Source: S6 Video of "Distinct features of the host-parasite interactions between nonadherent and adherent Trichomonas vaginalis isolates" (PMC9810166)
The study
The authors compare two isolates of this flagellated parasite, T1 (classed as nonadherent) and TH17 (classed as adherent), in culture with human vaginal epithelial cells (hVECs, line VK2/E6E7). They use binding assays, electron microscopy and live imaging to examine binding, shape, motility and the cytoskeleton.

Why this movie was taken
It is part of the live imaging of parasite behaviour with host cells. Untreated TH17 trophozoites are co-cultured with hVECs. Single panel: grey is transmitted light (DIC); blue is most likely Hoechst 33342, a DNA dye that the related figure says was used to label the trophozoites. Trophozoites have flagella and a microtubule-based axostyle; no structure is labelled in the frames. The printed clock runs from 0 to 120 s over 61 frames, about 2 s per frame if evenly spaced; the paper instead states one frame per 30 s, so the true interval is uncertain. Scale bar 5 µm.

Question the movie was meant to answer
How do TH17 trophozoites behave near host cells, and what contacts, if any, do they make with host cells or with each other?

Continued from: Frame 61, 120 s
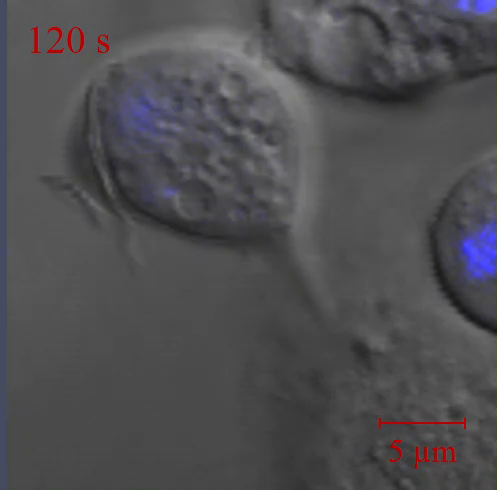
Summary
One TH17 trophozoite stays moored by a flexible rear link to an epithelial cell's margin throughout (0-120 s by the printed clock), while its front flagella keep working. The link repeatedly shortens and draws out (18-20, 32-34, 46-52 s), holds near 6 µm through much of 54-92 s, and recoils again at 118-120 s. Changing flagellar pull on a compliant tether explains this best, though force was not measured and actin or an internal axostyle could contribute. The body rolls, so its nucleus dims and returns, and its front cycles through beak, rounded and folded shapes (44, 64, 70, 78 s).

A second trophozoite turns beside or over the host without leaving. Out-of-focus bodies, probably other swimming parasites, pass the moored cell at 22-26 and 98 s. A third arrives in focus at 106-108 s, lies against the moored cell, and by 120 s has mostly or wholly drawn apart, without dislodging it. No parasite visibly flattens onto the host. If frames were really 30 s apart, these movements would be much slower and the encounter minutes long.

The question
The movie answers this partly. Near the host, one TH17 cell stays rounded, beating and rolling while its rear extension holds one place on the host margin (0, 30, 70 and 120 s). Recoil without release makes attachment much likelier than overlap, but neither the membrane junction nor its molecules are visible. The second cell's host contact is unresolved.

Between parasites, the only likely contact is with the third cell. The outlines overlap at 108 s, a border separates them at 112 s, and a gap opens by 120 s, favouring brief touching over firm adhesion. In other experiments with these isolates, about 80% of TH17 but few T1 cells bound vaginal cells in an hour, and about 60% of TH17 became amoeboid (PMC10434240). The moored cell holds on while still flagellate, perhaps an early or alternative contact. With few cells and no T1 in this movie, isolate-specific adherence cannot be judged from it.

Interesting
First, the link lengthens and recoils while its host end stays put, which may absorb flagellar pull and so prevent detachment. At roughly 1 µm thick it is stouter than the 70-540 nm tubular extensions reported for this species (PMC10270686), and it resembles the second parasite's spike at 34 s. It is therefore probably a posterior projection or drawn-out tail containing cytoplasm, with or without the axostyle. I am fairly confident of the compliance, not of its composition. Membrane, actin and tubulin labels, faster volumetric imaging, and separate actin and flagellar inhibition would test this.

Second, beak and fold shapes recur at the front, often with flagella at the beak's tip. The anterior may be soft enough for flagella to deform, but rolling could produce similar profiles. My confidence is moderate; high-speed three-dimensional imaging of labelled membrane and flagella could separate these.

Third, small DNA-dye spots accompany two parasites' movements. One is visible in the moored cell at 2-6 s, repeatedly from 40 s, and beside a vacuole at 120 s. They could be ingested DNA or microbes, inside or on the surface; *Mycoplasma* living in or on this parasite takes up DNA dye (PMC9239101). Hydrogenosomes, known to lack a genome, are unlikely. A T1 cell in the companion movie also shows separate spots, so they need not be peculiar to TH17. My confidence in their identity is low. Optical sectioning, DNase treatment of live cells, and bacterial 16S or *Mycoplasma* probes would help.

